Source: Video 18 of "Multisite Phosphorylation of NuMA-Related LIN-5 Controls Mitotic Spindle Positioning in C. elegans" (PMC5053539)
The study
LIN-5 (related to mammalian NuMA) acts with the motor dynein in spindle positioning and chromosome segregation. The authors change phosphorylated residues of LIN-5 by genome editing and test the effects in worms and early embryos.

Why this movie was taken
It is part of a set comparing meiotic embryos with normal, depleted or altered LIN-5. Here threonines 168 and 181 are replaced by alanine, which cannot be phosphorylated. The mother carried this allele over egfp::lin-5 and received RNAi against egfp to remove the tagged, functional LIN-5. Magenta: GFP::tubulin (microtubules, spindle). Gray: mCherry::DHC-1 (dynein heavy chain). Single merged panel, live wide-field imaging, 100x lens, 20°C, one frame per 10 s, 37 frames; anterior to the left. A Gaussian-blurred copy was subtracted from the images. No clock or scale bar is printed; which meiotic division is shown is not stated.

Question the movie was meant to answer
How do the meiotic spindle and dynein behave over time in an embryo with this altered LIN-5?

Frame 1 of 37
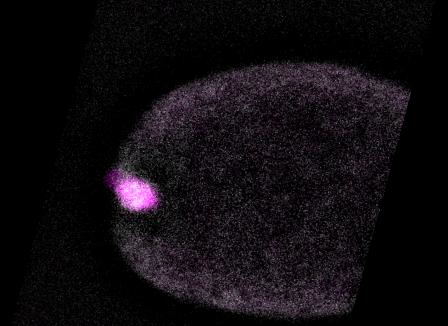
A fertilised C. elegans egg is completing female meiosis, in which a small spindle at the anterior cortex divides the maternal chromosomes and discards one set at each division into a polar body. This spindle has no centrosomes. From other work, its microtubules gather into poles with the help of ASPM-1, LIN-5 and dynein. The spindle lies parallel to the cortex until anaphase approaches, when it shortens, dynein accumulates at the poles and the spindle turns one pole toward the cortex, before the chromosomes separate and the outer set is expelled. The experiment asks whether dynein recruitment and rotation still occur when LIN-5 cannot be phosphorylated at T168 and T181 and the normal tagged copy has been depleted.

The spindle is already assembled, compact and next to the anterior cortex. Dynein overlaps tubulin through most of its body, with no clear concentration at two poles, so this is probably a stage before rotation, although its blurred outline and oblique tilt leave its pole-to-pole axis uncertain. A dimmer patch of tubulin with little dynein bulges outward beside it; it may be the first polar body, which would make this meiosis II, but this is a guess. Elsewhere, tubulin and dynein are diffuse in the cytoplasm.

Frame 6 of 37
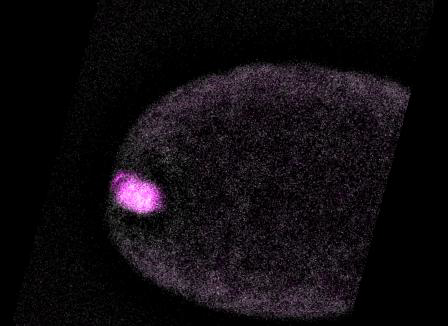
The spindle is gaining microtubules over these 50 s: its outline grows by about a fifth and its total tubulin signal by about a third, although some of this may be the spindle coming into better focus. It does not shorten or separate into two halves. The normal embryo and the LIN-5-depleted embryo of the same set also enlarge early in their movies, so this growth does not look like a defect of the altered LIN-5.

Dynein still overlaps tubulin through most of the body and has not resolved into two polar caps. Altered LIN-5 therefore has not abolished dynein's association with the spindle. That is weak evidence about the mutation, because dynein also coats the spindle in the LIN-5-depleted embryo.

The dynein-poor patch, which bulged over the egg's edge at the start, now lies just inside it and shows a curved tubulin rim around a darker centre. The rim appears to run into the spindle's own microtubules, so it is probably a bundle arching over the cortical side. Such loose bundles would fit weak pole focusing: in other work, loss of dynein or LIN-5 splays the poles of these spindles (PMC8963883). A polar body with chromatin inside remains possible, since no chromosome marker is present.

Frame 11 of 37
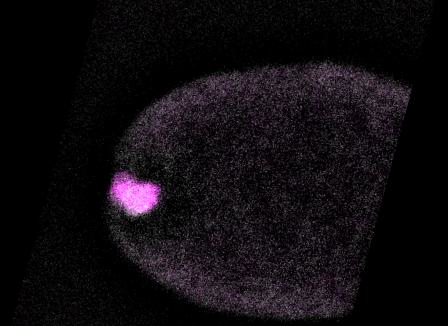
The spindle is still gaining microtubules without entering anaphase that can be seen: total tubulin rises by about another fifth while the mass stays continuous at the anterior cortex. Its smooth oval becomes angular about halfway through, with a blunt corner on the side away from the dimmer patch, and keeps that form to the end of the interval. An irregular outline would fit microtubule bundles that are not drawn into tight poles, although a turn of the spindle could also produce it. Without resolved poles or chromosomes it cannot be called the normal rotation.

Dynein still covers most of the body and is richest in the middle, with no cap at the new corner or opposite it. Its amount on the spindle does not rise with tubulin, so the added microtubules have not brought a visible surplus of motor with them.

The dimmer cortical patch loses its rim and dark centre and becomes a filled lobe, notched off from the spindle and still poor in dynein. This favours loose spindle microtubules over a polar body, although a polar body drifting through focus could look the same.

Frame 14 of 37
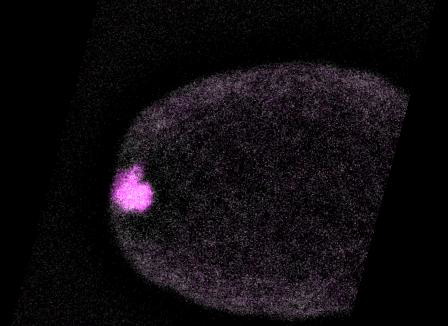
The spindle is changing shape without visibly entering anaphase. Its dynein-rich body draws in on the side facing the cytoplasm and becomes rounder, with its length falling by nearly a fifth, while tubulin pushes out from the lobe beside it. This outgrowth starts as a faint wisp and within 20 s is a short, blunt projection along the inner side of the lobe, separated from the body by a notch. It is probably a bundle of microtubules splaying out of the spindle, although tilt could also bring it into view.

The projection carries dynein roughly in proportion to its fewer microtubules, while the part of the lobe nearest the cortex stays poor in dynein. The projecting bundle therefore has the motor along it but is not drawn into a focused pole. In other work, oocyte spindles lacking dynein or LIN-5 have splayed, unfocused poles (PMC8963883), so weak focusing with this altered LIN-5 is a reasonable guess. It also makes the lobe look more like part of the spindle than a polar body, weakening the case for meiosis II.

The rounding could be early shortening or an end-on turn, but dynein still shows no paired polar caps.

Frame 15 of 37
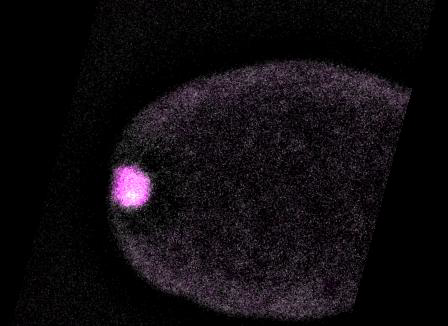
The spindle abruptly gathers into a single rounded mass: within 10 s the tubulin projection and its notch are gone. It does not get smaller in this step. Its outline is about a tenth larger, its length is unchanged and it holds somewhat more tubulin, so this is a rearrangement or a turn toward the viewer rather than shortening. The loose bundle may have been drawn into the body, or a turn may have brought it in line with the rest.

Dynein also brightens slightly and a distinct spot appears on the side away from the former lobe. Tubulin is dense in the same part of the spindle, so the spot may mark where microtubules are thickest rather than a pole collecting motor. There is no opposite cap. In the normal embryo of the same set, polar gathering looks quite different, with two opposed dynein caps and a paler middle.

The projection's sudden loss weakens my reading of it as a steadily growing bundle. Tubulin has not split, so anaphase is not evident.

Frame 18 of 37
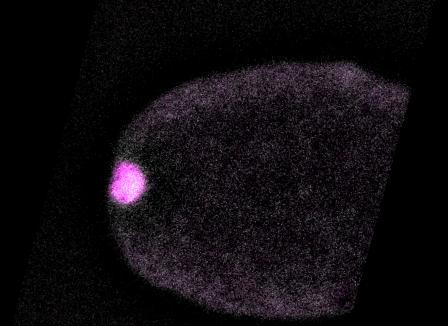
The spindle stays rounded against the anterior cortex and begins to shrink, losing about a tenth of its area over 30 s. Its tubulin becomes slightly denser as it does so, which fits microtubules being packed into a smaller body.

Dynein peaks about 10 s into the interval and has begun to decline by its end. The compact spot lasts for about that first 10 s, then gives way to a broader dynein-rich zone on the side facing the cytoplasm, leaving the cortical side with mostly tubulin and weaker dynein. One pole may be turning inward, or the cortical side may simply hold loose microtubules that carry little motor, as the former lobe did. The second reading needs no rotation. No dynein cap has appeared at the cortex, so rotation is not established.

Tubulin has only a shallow notch on its cortical side and no gap across it. The egg surface becomes uneven, with a dent far from the spindle. In other work, shallow ingressions across the egg accompany anaphase B (PMC10569601), but the outline also wavered earlier, so this dent alone cannot time anaphase.

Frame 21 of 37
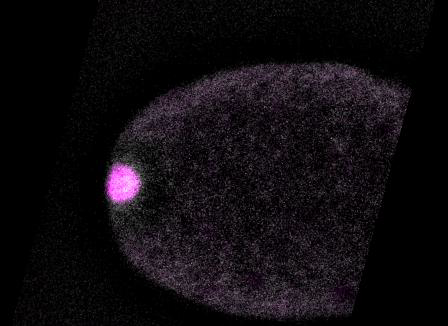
The spindle contracts against the anterior cortex while dynein starts to leave it. Over 30 s its cytoplasmic side draws toward the cortex and its area falls by about 15%, yet tubulin within it becomes about a tenth denser. The cortical notch fills in, leaving a smooth, continuous mass. In other work, microtubule number and density rise in early anaphase as these spindles shorten, and microtubules come to lie between the separating chromosomes (PMC8225387). This spindle is therefore probably near anaphase onset, and a tubulin mass without a gap would not argue against it.

Dynein relative to tubulin falls by roughly a fifth. It remains somewhat richer toward the cytoplasm but does not sharpen into a cap. In the normal embryo, dynein instead gathers into two opposed caps as the spindle shortens, without an overall loss. The altered spindle thus contracts as its dynein declines, which is the opposite of polar accumulation. Cytoplasmic dynein barely changes, so bleaching does not explain the loss. Without poles, rotation remains unproven.

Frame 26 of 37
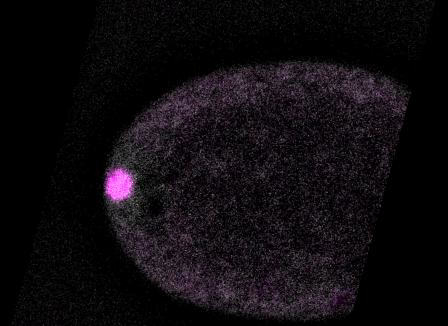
The spindle loses microtubules and dynein together. Over these 50 s its area falls by about a third, shrinking both along the cortex and away from it, and its tubulin now also becomes less dense, so its total falls by about half. Sliding of the poles toward each other would concentrate tubulin, so net microtubule loss must contribute. In other work, density falls in this way by mid anaphase after its early rise (PMC8225387), so chromosome separation is probably under way although no chromosome marker shows it.

Dynein on the spindle drops by about a third, while cytoplasmic dynein stays steady. What remains is spread over the body, still slightly richer toward the cytoplasm, with no polar cap. In the normal embryo, a spindle at this degree of shrinkage still carries strong dynein, including an inner cap left after rotation. The LIN-5-depleted embryo loses dynein without caps, as this one does.

The egg's dent away from the spindle smooths out, consistent with a brief cortical contraction relaxing. By the end, a small, dark, rounded spot that excludes dynein lies in the cytoplasm beside the spindle, probably a vesicle.

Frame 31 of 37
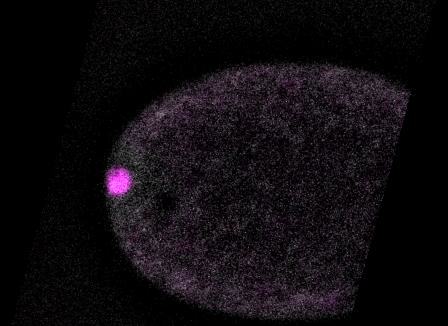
The spindle loses most of its remaining dynein in these 50 s. The motor's excess over the neighbouring cytoplasm falls by more than half, faster than tubulin does, leaving a faint trace by the end, while dynein elsewhere in the egg is unchanged. It therefore probably unbinds rather than bleaches. In the normal embryo, dynein also leaves the spindle late, but only after forming polar caps and turning with them. In other work, dynein likewise decreases at the poles by late anaphase (PMC8963883). Here it disappears without visible caps, as in the LIN-5-depleted embryo.

Tubulin keeps shrinking as one mass, by about the same fraction along the cortex and away from it, so the change is mainly loss of microtubules. With no chromosome marker the moment of separation cannot be seen, but the loss of dynein and tubulin fits an anaphase spindle better than one waiting in metaphase.

The faint dynein left is too weak and noisy to show a polar bias or rotation. The dynein-tinted zone beside the spindle is not good evidence of cortical recruitment, because subtracting the blurred image can darken tubulin around so bright a spindle.

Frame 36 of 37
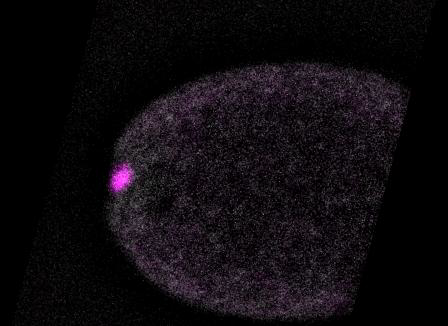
The spindle remnant keeps losing microtubules at the anterior cortex: its total tubulin falls by nearly half, and it thins from a nearly round mass to a narrow oval while its length hardly changes. This looks more like microtubule loss or tighter bundling than anaphase elongation, though a turn could also expose a thinner profile. Tubulin stays in one piece, as a midzone between separated chromosomes would.

Dynein is now only a trace, far weaker relative to tubulin than at the start of the contraction. The motor no longer appears to be a major part of this structure, and it left without ever forming paired polar caps.

The oval's long axis leans about 25° from the local cortex. That could mean the spindle never rotated, but the outline is a poor guide. The normal embryo, in which dynein caps show the axis turning, ends with an almost round remnant, and the LIN-5-depleted embryo ends with a bar pointing roughly away from the cortex. Rotation therefore stays unresolved here.

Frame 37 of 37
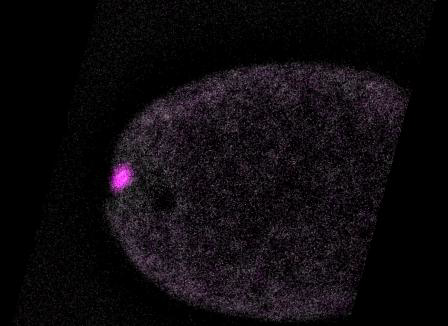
The spindle does not visibly change in these last 10 s. It remains a small oval of tubulin at the anterior cortex with only a trace of dynein, and no polar body expulsion is visible. The small rounded region in the nearby cytoplasm persists and excludes dynein more clearly than tubulin. It is small, and lies farther from the remnant than the whole spindle was long at the start, so it is probably a vesicle or other organelle rather than a maternal pronucleus.

Over six minutes, the spindle with altered LIN-5 first gained microtubules, then contracted from about 160 s and lost most of both tubulin and dynein. No pair of dynein caps formed. The normal embryo forms clear caps for about 50 s under the same display, so their absence here is not a limit of the imaging. The LIN-5-depleted embryo also lacks caps and loses dynein as it contracts. This fits a role for T168/T181 phosphorylation in late dynein accumulation at the poles, with contraction proceeding without it. Each condition is one embryo, the altered LIN-5 comes from a single gene copy, and the chromosomes are unmarked, so neither the cause nor completion of anaphase is proved.

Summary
In worm eggs, a small spindle without centrosomes sits at the anterior cortex and discards maternal chromosomes into polar bodies. Known from other work: LIN-5, ASPM-1 and dynein gather microtubules at poles, and dynein builds up strongly at the poles in early anaphase and is needed for rotation (PMC8963883). Here the assembled spindle, with dynein over its body and a dynein-poor lobe at its cortical side, gains tubulin for about two minutes. By 130 s a bundle projects from it; by 140 s the projection is gone and the spindle is one rounded mass. Contraction begins at about 160 s. Tubulin density peaks near 200 s, then area, density and total tubulin all fall, leaving a thin oval with about a tenth of the peak tubulin at 360 s. Dynein declines from about 160 s, relative to tubulin as well, and is only a trace after 300 s. A rise and then a fall in microtubule density accompanies anaphase in other work (PMC8225387), where microtubules lie between the chromosomes. Anaphase has therefore probably occurred, although tubulin never splits and chromosomes are unmarked.

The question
Largely answered for dynein, not for rotation. Dynein coats the spindle with altered LIN-5 at first (frames 1 to 16), shows one brief spot (frames 15 and 16) and a mild bias toward the cytoplasm, then leaves (frames 17 to 31) without forming a pair of polar caps. In the normal embryo of the set, two opposed caps form at 220 to 260 s as the spindle shortens, their axis turns toward the cortex, and dynein leaves only afterwards. The LIN-5-depleted embryo resembles this one: dynein on the body, no caps, then loss during contraction. So phosphorylation at T168/T181 is probably needed for late polar accumulation, but not for dynein's early association or for contraction, neither of which appears to need much LIN-5 at all. Rotation is unresolved because no poles can be identified, and the final outline does not report it. One embryo per condition, and altered LIN-5 from a single gene copy, limit the conclusion.

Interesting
1. Dynein leaves early. When the spindle has shrunk to about 60% of its largest area, spindle dynein is about half its peak here but still near its full level in the normal embryo. Cytoplasmic dynein falls by less than a tenth, so bleaching is not the cause. Phosphorylated LIN-5 may hold dynein on the spindle during anaphase; reduced LIN-5 dose could do the same. Confidence moderate. Matched LIN-5 levels and several embryos per genotype would decide.

2. The projection at frames 13 and 14 carries dynein in proportion to its tubulin, yet splays and then disappears within 10 s. Poles may be poorly focused, as after LIN-5 depletion in other work, or the spindle may simply have turned. Confidence low. Fast volumetric imaging with ASPM-1 would show which.

3. A small rounded region that excludes dynein lies near the spindle from about frame 26 to the end. It appears while the spindle is still contracting and lies well away from it, so a vesicle is more likely than a forming pronucleus. Confidence low to moderate. Histone and nuclear-envelope markers would decide.

